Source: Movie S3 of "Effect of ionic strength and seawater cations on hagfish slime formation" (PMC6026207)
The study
The authors mix slime exudate collected from Atlantic hagfish (Myxine glutinosa) with waters of different salt content and examine the thread skeins, the mucin vesicles and the whole slime. A skein is a single protein thread, up to 30 cm long and 1–3 µm in diameter, coiled up like a ball of wool. Exudate also contains mucin vesicles, and was stored in oil (medium-chain triglycerides) or in a high-osmolarity citrate/PIPES buffer before use.

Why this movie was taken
To film individual skeins in low ionic strength liquids. The text names 10 mM NaCl (ionic strength 0.01 M) and seawater diluted to 10% (0.06 M). The first and last frames differ in appearance, so the file probably joins several clips; the order of solutions and any changes of magnification are not known. Unstained transmitted-light microscopy, 20× or 40× objective; no fluorescent markers. No clock or scale bar is visible in the frames checked, the real frame interval is not stated, and many frames are repeats.

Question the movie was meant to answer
What happens to a skein's size, shape and thread over time in low ionic strength solutions?

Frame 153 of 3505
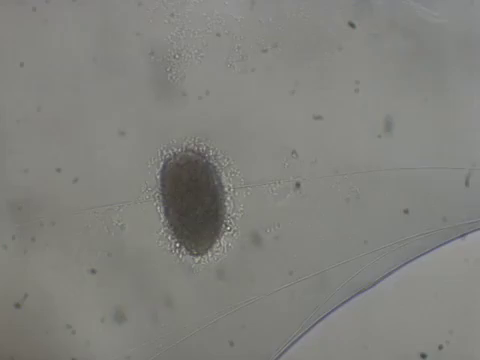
The dark oval body is a thread skein, the product of one gland thread cell: a single long filament of intermediate-filament-type protein, packed in tight loops. Hagfish eject skeins together with mucin vesicles from gland mucous cells. In seawater, other work shows that the vesicles swell and burst while the skein unravels. In Atlantic hagfish this is driven by mixing and by mucus pulling on the thread (PMC4931674), and a water-soluble glue between the loops probably has to be lost as well (PMC5550916). The titles before this clip name 10 mM NaCl (0.01 M), far below seawater, so the test is whether the protein thread stays packed, unravels or takes up water and swells when few ions screen its charges.

At present the skein is still compact: its outline is smooth and its body is so densely coiled that little light passes through. A halo of small refractile granules clings to it, probably mucin vesicles or their remains, though droplets of storage oil are possible. Fine threads show that some filament has already been drawn out nearby. One meets the skein on both sides, so it may be its own loosened end or a neighbour's thread crossing it. The curved boundary nearby is probably a bubble or an oil–water interface. One frame cannot show whether swelling has begun.

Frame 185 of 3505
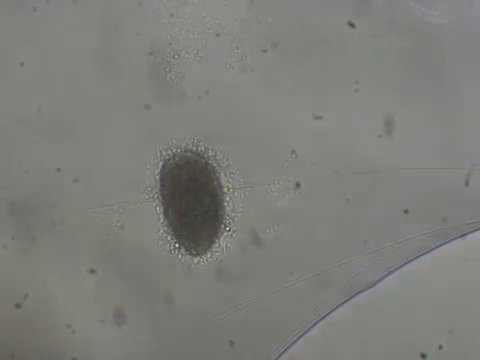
The skein holds its packing over this interval: it neither swells nor loosens measurably, and its outline, density and the thread meeting it on both sides stay where they were. Time is passing, because one small free particle drifts steadily past the skein. The liquid there is therefore probably moving slowly, yet this weak flow draws no new loops from the coil. That fits a thread whose loops are still held together, perhaps by residual adhesive between them, with no pull strong enough to peel them apart. It could equally mean that little of the dilute solution has reached the skein yet.

The granule halo also stays in place, with no obvious burst or dispersal, so the granules are probably stuck to the skein or its surface residue. Their identity remains open. The gaps that now appear in the fine threads are most likely compression loss, not breakage, since the remaining segments have not recoiled or shifted.

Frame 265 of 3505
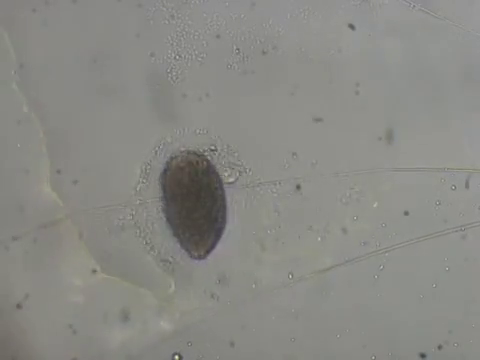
The added liquid now appears to reach the skein, and it strips off the granule halo before the coil opens. The field darkens briefly, probably as a drop is applied. The old curved boundary then gives way to new irregular fronts and scattered droplets, as expected if water is displacing storage oil. This favours the earlier idea that the skein had held its shape because little solution had reached it.

The halo stays tight until late, then lifts off quickly as a coherent arc. It leaves a clear gap on one side and almost no granules on the side nearer the droplets. Water wetting the thread surface and pushing an oily film outward would explain this; transparent mucin swelling is an alternative, but no vesicle can be seen bursting.

The skein remains packed, and its slight enlargement is too small to call swelling. The adjoining threads are again continuous, confirming they had not broken. Adhesion between loops probably still resists this flow.

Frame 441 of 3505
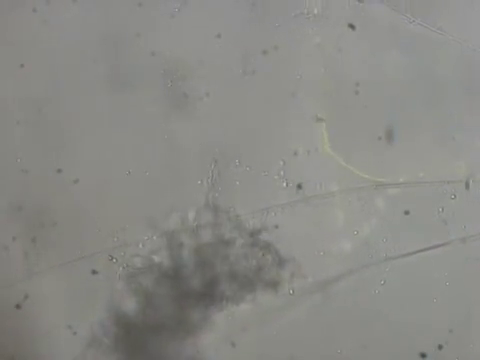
The skein loses its packing and opens into a loose, tangled cloud of thread. Loosening starts at the tapered end, as a fringe of free loops, while the blunt end stays dense. The opening front then sweeps through the coil as the skein turns and is carried away from its old position. The change is fast until much of the skein has opened, then slower as the mass spreads and thins.

Loops come free in bulk, not as one thread paying out, and no tether is seen pulling them. Probably water dissolved the adhesive between loops, while poorly screened charges made the protein thread take up water and its loops repel. Release of stored bending strain and the flow may add to this. Thread thickening cannot be resolved here.

The granule halo stays behind, then mostly disperses. The thread that seemed to meet the skein also stays put, so it was probably a neighbour's thread crossing it, not its own loose end.

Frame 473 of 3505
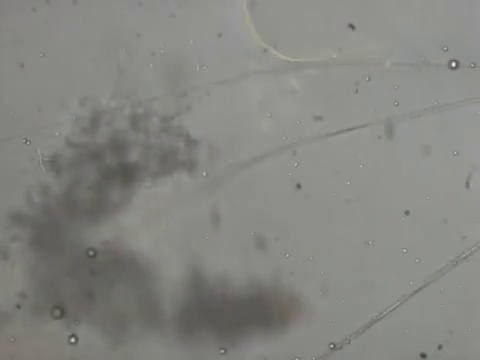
The skein has now partly opened: one end is a loose mesh of loops, and beyond it lies a body that is still dense. Most of the apparent travel is not biological. The mesh, neighbouring threads and oil droplets shift together, so the stage was probably moved to follow the skein.

The mesh hardly changes its spread or form, so fast opening has ended in this part. Its loops stay together as an entangled cloud, probably because they belong to one continuous thread and have little stored bending strain left to release. A paler cloud curves away from the mesh, out of focus, so the thread mass probably also extends in depth.

The dense body is probably the blunt end noted earlier, where water and adhesive loss have lagged, though a second skein is possible. Its far tip advances away from the nearly still mesh by almost a tenth of the original skein length between stage moves, so this part is still lengthening. Its edge turns from fairly smooth to ragged late in the interval, which suggests outer loops are beginning to come free. Blur prevents any test of thread swelling.

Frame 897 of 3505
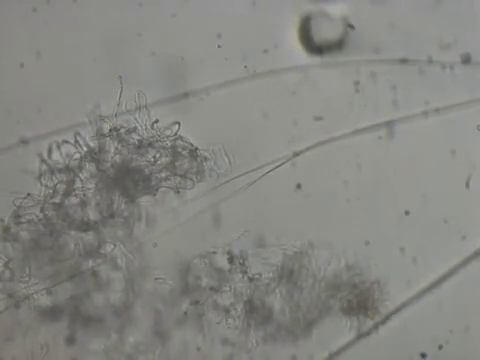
The dense remnant of the skein now opens too, and loosening moves along it toward its far tip. The body first lengthens quickly away from the mesh, then creeps more slowly as it turns into a pale, ragged mass of loops. Only a small dark tip stays tightly coiled. Its spread is continuous with the mesh, supporting the idea of one skein opening end to end.

Sharper focus resolves single smooth loops in the mesh. A few shift or push slightly outward at its edge, but the thread does not pay out and the loops stay entangled. Neighbouring threads barely move, so strong flow is unlikely to be driving this. Probably dilute water reaches deeper loops gradually, dissolving adhesive and letting weakly screened threads separate, with stored bending strain helping. Thread swelling cannot be separated from focus changes here. The curved boundary shrinks to a small ring, suggesting a dissolving air bubble, though a retracting oil drop remains possible.

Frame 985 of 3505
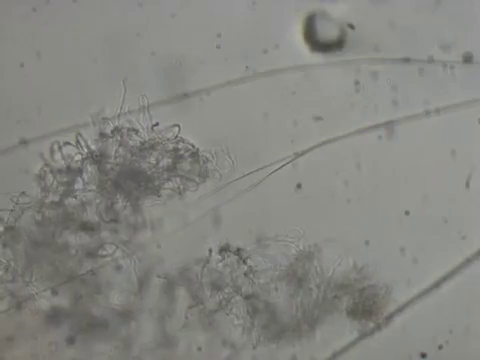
The skein is now in slow, local rearrangement: its loosened thread relaxes, but the mass gains little new spread. In the later-opening part, one dark kinked strand lifts off the edge and swings gradually from slanted to nearly upright, and pale loops rise into clearer view beside it. The last coiled tip edges outward until it overlaps a neighbouring thread, yet it stays denser than the rest, so some loops there are probably still glued or too tightly packed for water to separate.

The older mesh shifts a few loops but keeps its outline. Because neighbouring threads hardly move, the swinging strand is more likely releasing bending strain as local contacts give way than being dragged by strong flow, though weak local currents remain possible. No long thread end pays out, so in this dilute liquid loosening has not become full unravelling. The visible loops do not clearly thicken; focus limits that test. The ring keeps shrinking, consistent with a dissolving bubble.

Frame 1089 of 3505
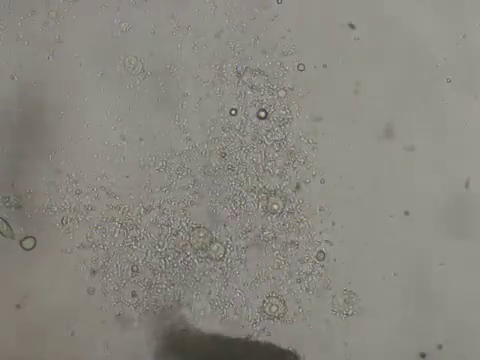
A different skein is now being tested in a new clip, with no new title, so the liquid is still 10 mM NaCl, and it loosens soon after being wetted. It starts as a tightly coiled spindle, tapered at one end, in a broad bed of granules. During a dark spell, probably as the drop is applied, it is pushed out of this bed while still compact, so flow alone does not open it. It then turns and is carried largely out of view. Its surface becomes ragged, and the narrower end frays into a pale fringe, as in the first skein. Those end loops probably lose adhesive first or have more room to separate.

The granules are redistributed and look paler, but many persist. If they are mucin vesicles, most have not visibly ruptured; other work shows that a fraction of vesicles need calcium to do so, and this solution adds none. Focus could also explain the paling. Larger rounded bodies, some with a refractile core, are now seen among them, probably cells or cell remnants from the glands. The skein's crop at the edge prevents any measure of swelling.

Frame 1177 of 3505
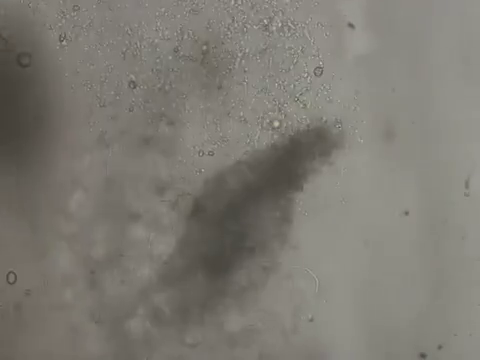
The second skein is opening end to end, as the first did, from its frayed end toward its still-coiled end. At first only the coiled end stays in view, rounded and dense, while a grey, out-of-focus cloud spreads from the frayed end over the granules, probably loosened loops lying in another plane. The stage is then moved: the granule bed and a core-bearing body shift together, so most of the skein's apparent jump is not its own. The skein now grades from a dense, narrow tip into a broad, ragged mass of thread. The tip probably keeps its packing because water reaches those loops last.

No long thread pays out, so loosening in bulk again fits loss of adhesive plus loop repulsion better than pulling. A short, curved stretch of thread shows beside the mass, but its ends are not in focus, so whether it is attached cannot be seen. Many granules persist, without visible bursting. The core-bearing bodies lose their clear outlines, which may be lysis in dilute liquid, but overlying thread and defocus explain it equally well. The dark blur at the far side may be another skein.

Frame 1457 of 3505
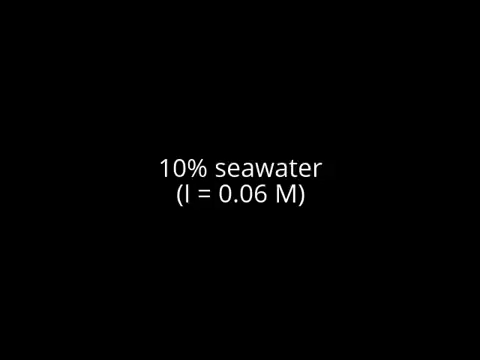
The second skein keeps loosening from its frayed end, while its far end, now drawn out into a narrow tip, holds the densest coil. As focus improves, the body shows crosswise bands, probably stacked layers of loops still keeping their gland packing. Gaps then widen between the bands, so more light passes and the dense zone retreats toward the tip, which itself sheds short loops. Smooth, kinked threads lie spread at the loosest end with no long end paying out, as expected if inter-loop adhesion fails layer by layer. The curved thread beside the mass resolves into a loop reaching back toward the skein.

Granules thin out to roughly half in the later part, although larger bodies stay put. Vesicle rupture, selective drift or focus could explain this. If it is rupture, it happens without added calcium, because 10 mM NaCl contains none, though the exudate may carry some. At least one core-bearing body persists, weakening my lysis suggestion.

A title now announces 10% seawater at 0.06 M, so the 10 mM NaCl tests end here. Next comes a test with more screening and some divalent cations; thread swelling remains unproven.

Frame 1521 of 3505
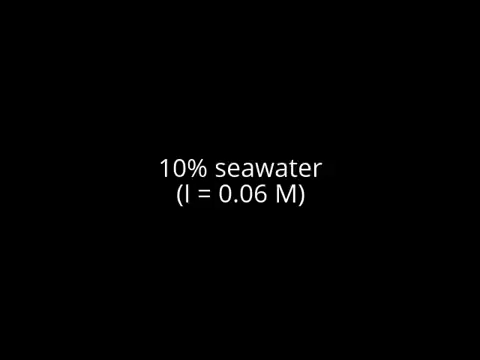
No skein is in view: the title for 10% seawater (0.06 M) stays up throughout, so this interval tells us nothing new about the thread, its adhesive or the vesicles.

The coming clip can help separate two explanations left open so far. Going from 0.01 to 0.06 M shortens the reach of electrostatic repulsion in water from about 3 to just over 1 nm. If repulsion between charged loops drives the loosening, a skein should probably open more slowly or less widely here. If water simply dissolves the adhesive between loops, opening should look much the same. The comparison is imperfect, because diluted seawater also brings roughly 1 mM calcium and about 5 mM magnesium, which could bridge charged proteins or help calcium-dependent mucin vesicles rupture, and wetting and flow may differ between clips.

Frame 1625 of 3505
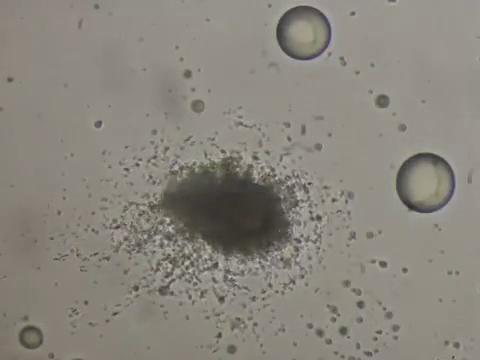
The third skein, now in 10% seawater, is wetted, and its outer thread begins to loosen while the core stays densely coiled. It starts compact within a tight granule halo. As the drop is probably applied, brightness swings and thin streaks are drawn out from the skein's surface; one, carrying granules, trails from the narrower end and then scatters. They are probably mucin or surface residue pulled by the flow, though some thread may be in them. Round droplets appear and the halo spreads outward within a short time. The skein's area grows by about a fifth in the same step, then much more slowly. At the end its crisp outline turns fuzzy nearly all round and its body becomes more evenly grey, although the granules beside it stay sharp. Outer loops are therefore probably separating as adhesive gives way, but the skein rising out of focus could add to the blur.

The skein and the new droplets hold position and no long thread pays out, so the brief pull did not unravel the coil. Many granules persist as discrete dark bodies. If they are mucin vesicles, the calcium here has not visibly ruptured most of them. Loosening thus seems to survive the stronger charge screening, but it is too early to compare rates or judge thread swelling.

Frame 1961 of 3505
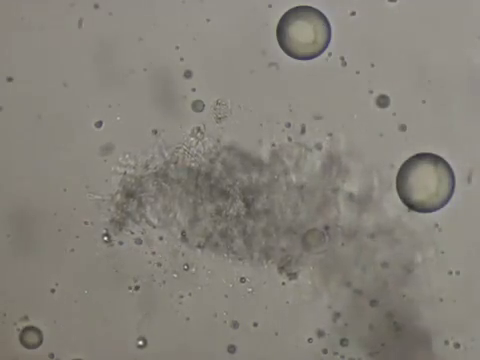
The third skein opens end to end in 10% seawater, from its narrower end toward its blunt end, and is largely a loose mesh by mid-interval. First the narrow end clears to grey and the dense coil shrinks to a core at the blunt end. That core then stretches away as a blurred, still dense remnant, after which the mesh only thins slowly. The droplets stay fixed, so this is real movement. No single thread visibly pulls the coil open, though blurred strands sweep past and flow may help. Stronger charge screening therefore does not prevent opening, which favours adhesive loss over repulsion alone; unequal wetting and unknown timing prevent a rate comparison.

The granules persist while the skein opens, then turn pale and mostly vanish, though nearby droplets stay sharp. If they are mucin vesicles, they probably swell and rupture, perhaps helped by calcium, so my remark that most were intact held only for the early stage. No single burst is resolved, and some may have been carried away. Thread thickening remains untestable.

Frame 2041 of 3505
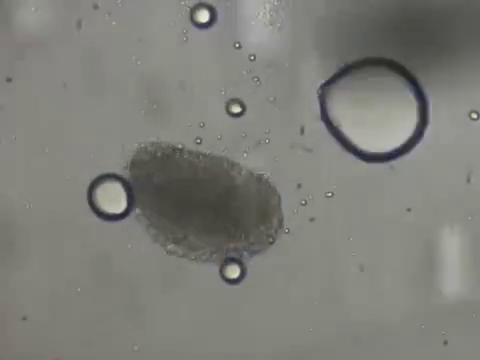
A fourth skein is wetted in a new clip and starts to loosen from its surface inward. No new title is seen, so the liquid is still 10% seawater. The skein begins compact and smooth-edged, with fine crosswise rows that probably mark ordered layers of loops. Liquid then arrives abruptly. A fine bright line beside the skein marks the edge of the dark band as this happens, so it is probably the margin of an oil film rather than thread; it then disappears and sharp-edged drops appear. The largest rounds up while pinned at one point, as expected of oil or air under surface tension.

The skein stays in place, but its edge turns ragged, the rows fade, and it grows by roughly a tenth in both length and width. It ends with a paler, granular rim around a dense core. Adhesive is probably failing first in the outer loops, where water arrives; focus drift and a late exposure step may add to this look. Few granules surround this skein, so early loosening probably needs little mucin nearby. The modest enlargement could be loop separation or thread swelling.

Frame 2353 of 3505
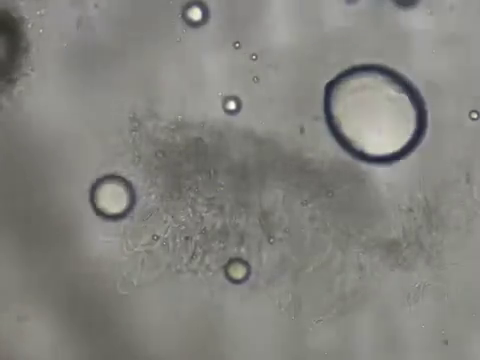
The fourth skein opens completely, probably in 10% seawater, into a broad mesh about twice its former length. The end beside the rounded drop and one flank fray first, while the far end keeps its coil. That end then breaks into dense patches and fans out as fine loops, and the core disappears. Opening is fast at first, then the mesh mainly thins. So loosening was not evenly surface-to-centre, as I had suggested, but also ran end to end.

Small droplets stay put while thread spreads past them, so the expansion is real. The first-frayed end barely moves, probably because it is held at the drop or glass, and nearly all the lengthening is toward the far end. Adhesive loss and released bending strain could free the loops; drifting blurs suggest that gentle flow helps spread them. Few granules are near, so bulk opening probably needs little local mucin, although dissolved mucin would be invisible. Single loops look fine and smooth, without obvious thickening, but focus and contrast limit that test.

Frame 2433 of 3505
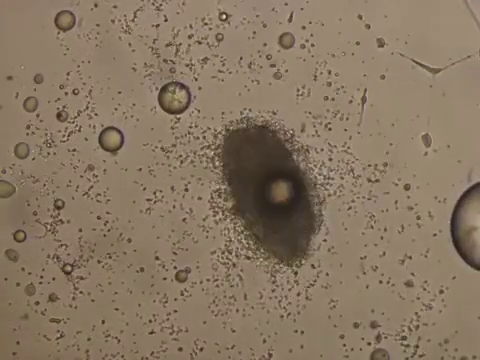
A fifth skein is now tested in a new clip, with no new title, so the liquid is still 10% seawater. It stays tightly coiled but lengthens slowly by roughly a tenth, mostly at one end, while the opposite end barely moves. Free droplets nearby hold position, so this is not stage drift. Its width hardly changes, so the first loosening may be between loop layers along its long axis. Slight swelling or tilting of the skein are alternatives. The round drop or bubble over the skein shifts a little the same way.

A fluid front beside the skein retracts quickly and rounds up, leaving drawn-out residue, before most of the slower lengthening. Water displacing oil could explain this, so the skein has probably already been wetted; the retraction draws no thread from the coil. The granule halo persists without visible bursting, so if these are mucin vesicles, most remain intact. The final dimming is even and sudden, as in an exposure change, so it says nothing about the liquid.

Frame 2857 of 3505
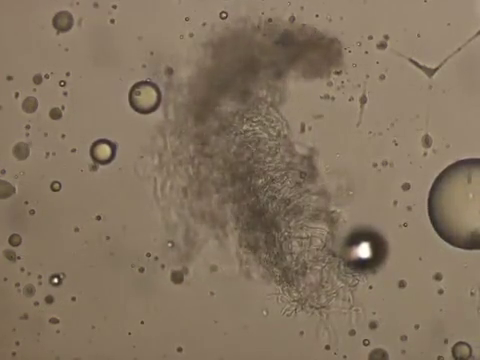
The fifth skein opens end to end, roughly doubling its length, while the granules around it vanish. The end near the round bubble frays first, then one flank spreads as blurred strands. The opposite end stays densest as it moves outward steadily and bends over. Many small droplets stay fixed, so the spreading is real, and the earlier slow lengthening was probably its start. In the opened part, fine smooth loops still lie crosswise in layers, as expected if adhesion between layers fails before the gland packing is lost. No long end pays out, and thickening cannot be judged.

Granules far from the skein disappear first and those hugging it last, so my remark that most remained intact held only early on. This inward order suggests that dilute liquid reaches them progressively. If they are mucin vesicles, they probably swell and rupture; flow may remove some. Invisible swollen mucin could therefore help push or pull loops apart here, although the skein was already fraying while many granules remained.

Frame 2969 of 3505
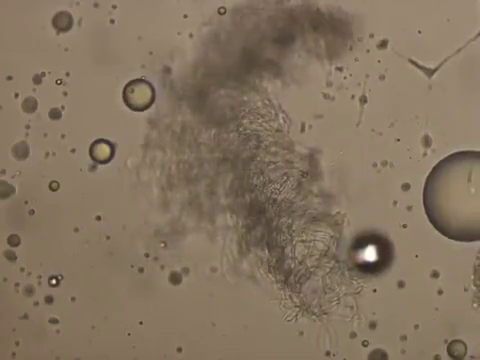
The fifth skein is past its fast opening and now creeps apart, with most of the change at its last coiled end. That bent end edges outward steadily, by less than a tenth of the skein's length, and its dense cap pales and frays into short strands. Adhesive is therefore probably failing in the final loop layers. The loosened flank also broadens, and its trailing strands swing outward and become more diffuse. The loops near the bubble keep their crosswise layering, perhaps because they are entangled or partly stuck to the glass.

Most small droplets hold still, so this is not stage drift. The bubble and the drops beside the loosened flank move slightly away from the skein, but the large drop moves the opposite way. Swelling thread mass or invisible mucin could push its neighbours, yet uneven local currents fit equally well. No long end pays out, and the resolved loops do not clearly thicken. A granular mass newly enters at the edge of view, possibly another skein's loosened material.

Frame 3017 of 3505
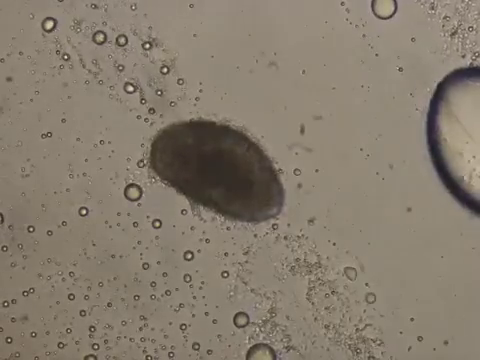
A sixth skein is wetted in a new clip and enlarges steadily while its coil stays dense; no title is seen, so the liquid is still 10% seawater. The skein starts smooth-edged and compact. After a dark spell, probably the drop being applied, many droplets surround it, as expected if water breaks up storage oil. A large drop or bubble nearby slowly rounds up as its pinned edge lets go.

The skein grows by somewhat more than a tenth in both length and width. The end facing the granule patch moves out most, but the opposite end and the flanks also advance. Small droplets around it hold position, so the growth is real. Its outline also roughens and the layered shading inside fades. Growth in every direction suggests that water is entering between the outer loops and weakening their adhesive all round, but thread swelling would also enlarge a packed coil, and the focus change on wetting may account for part of it. No thread visibly pays out. Granules persist and show with more contrast, so if they are mucin vesicles, early enlargement precedes any widespread rupture here.

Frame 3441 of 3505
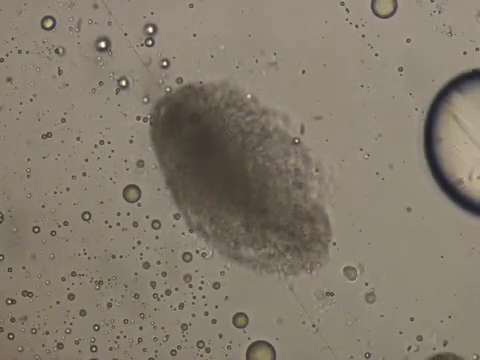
The sixth skein expands into a loose, still oval mass, its length and width each growing by roughly half. Expansion is fast at first, then nearly stalls. Both ends move outward among fixed droplets, the end facing the granule patch about one and a half times as far as the blunt end, so this is real growth. The long axis also swings by about twenty degrees, so the mass turns or spreads unevenly as it grows. The flank facing the large drop opens most into crosswise loops, while a dense strip persists along the other side.

Unlike most earlier skeins, this one enlarges as a whole rather than mainly from one end. Water probably enters between many loop layers at once, weakening adhesive and letting loops repel. Thread swelling could contribute, but single-thread thickness is not resolved.

The granules first become rounder, larger and brighter, then fade and largely vanish. This is the clearest sign yet of mucin vesicles swelling and rupturing, though refocusing may add to it. Their released mucin could help push loops apart. The straight line emerging beyond both ends runs beneath or over the skein, probably a scratch or taut neighbouring thread, not a paid-out end.

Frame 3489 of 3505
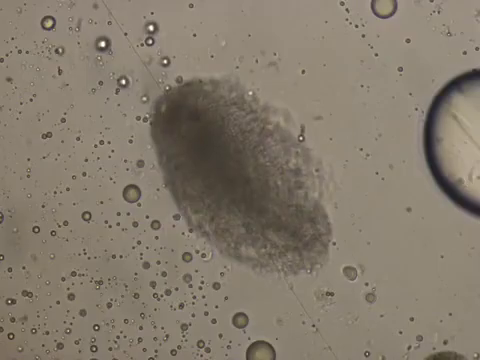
The sixth skein has almost finished expanding and now only creeps outward on its already loosened flank. A small droplet on that flank is carried away from the skein steadily, by about two to three percent of the skein's length, and the edge near the blunt end also moves out slightly. Most surrounding droplets hold still, so the mass itself is probably growing, as water separates a few more loops. The dense strip persists, so many loops are probably still glued together, or packed too tightly to open in the time shown.

The straight line runs unbent beyond both ends, unmoved by the expansion, and a similar line shows through the large drop. That favours scratches on the glass over thread.

No end pays out. The study concludes that skeins swell radially and unravel in an uncontrolled, tangle-prone way without ionic strength. This skein's bulk, crosswise opening fits that tendency at low salt, but loop separation and thickening of the thread itself remain inseparable here.

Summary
A hagfish skein packs one long protein thread into layered loops, probably held by adhesive and stored as a compact coil. Frame numbers are the only clock. Six skeins are filmed: titles place the first two in 10 mM NaCl (0.01 M) and the later four after the 10% seawater title (0.06 M, about frames 1457–1521). The first skein stays packed until liquid arrives near frame 265. It then opens quickly from its tapered end by frame 441, and its dense remnant loosens by frame 897. The second opens similarly (frames 1089–1457). In 10% seawater, the third and fourth become loose meshes by frames 1961 and 2353. The fifth roughly doubles its length by frame 2857, and the sixth expands as a whole by frame 3441, then nearly stalls. Water probably weakens adhesion, letting bending strain, loop repulsion and gentle flow separate loops. No skein visibly pays out a long thread end. Surrounding granules, probably mucin vesicles, often disappear during or after opening.

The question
The movie answers this partly. Size and shape are clear: after wetting, compact skeins enlarge and become ragged, tangled masses (frames 153 to 897, 1625 to 1961, 2433 to 2857), except that the sixth stays oval (3017 to 3489). The fourth and fifth roughly double in length, while the sixth gains about half in length and width. Opening is fast, then slow, and dense parts can persist. The thread comes loose as bulk loops, best resolved at frames 897 and 1457, where they look smooth and kinked. Whether the thread itself swells is not answered, because focus and resolution hide its thickness.

The companion movies give a partial control. In ion-free water, skeins open in bulk much as here; in 0.1–0.5 M solutions, the bodies stay compact for hundreds of frames and shed thread loop by loop, mostly from one end. Low salt therefore probably favours bulk opening. Playback speeds and wetting differ, and no skein in complete seawater is shown, so rates cannot be compared.

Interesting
1. Most skeins open from one end, often the narrower, while the other stays coiled (frames 441, 1177, 1961). Skeins at high salt in the companion movie also start from one end, so adhesive or packing may differ along the skein, though uneven wetting could contribute. I am fairly sure of the pattern, not the cause. Wetting skeins uniformly in a flow cell, with labelled adhesive, would test it.

2. Granules around the fifth skein vanish from far to near (frames 2433–2857). Those around the sixth round up and brighten first (frames 3017–3441). Around the second, in 10 mM NaCl without added calcium, they persist at first but thin to roughly half by frame 1457. This suggests vesicle rupture as liquid reaches them; calcium may help but does not look essential for all of them. Confidence is moderate, as focus and drift also change. Mucin staining and matched solutions with and without calcium would test it.

3. Loops in the fifth skein keep crosswise layers after opening (frames 2857–2969), so adhesion between layers may fail before order within them. Confidence is low to moderate, since sticking to glass could preserve order. Confocal imaging of labelled, freely suspended skeins would test it.

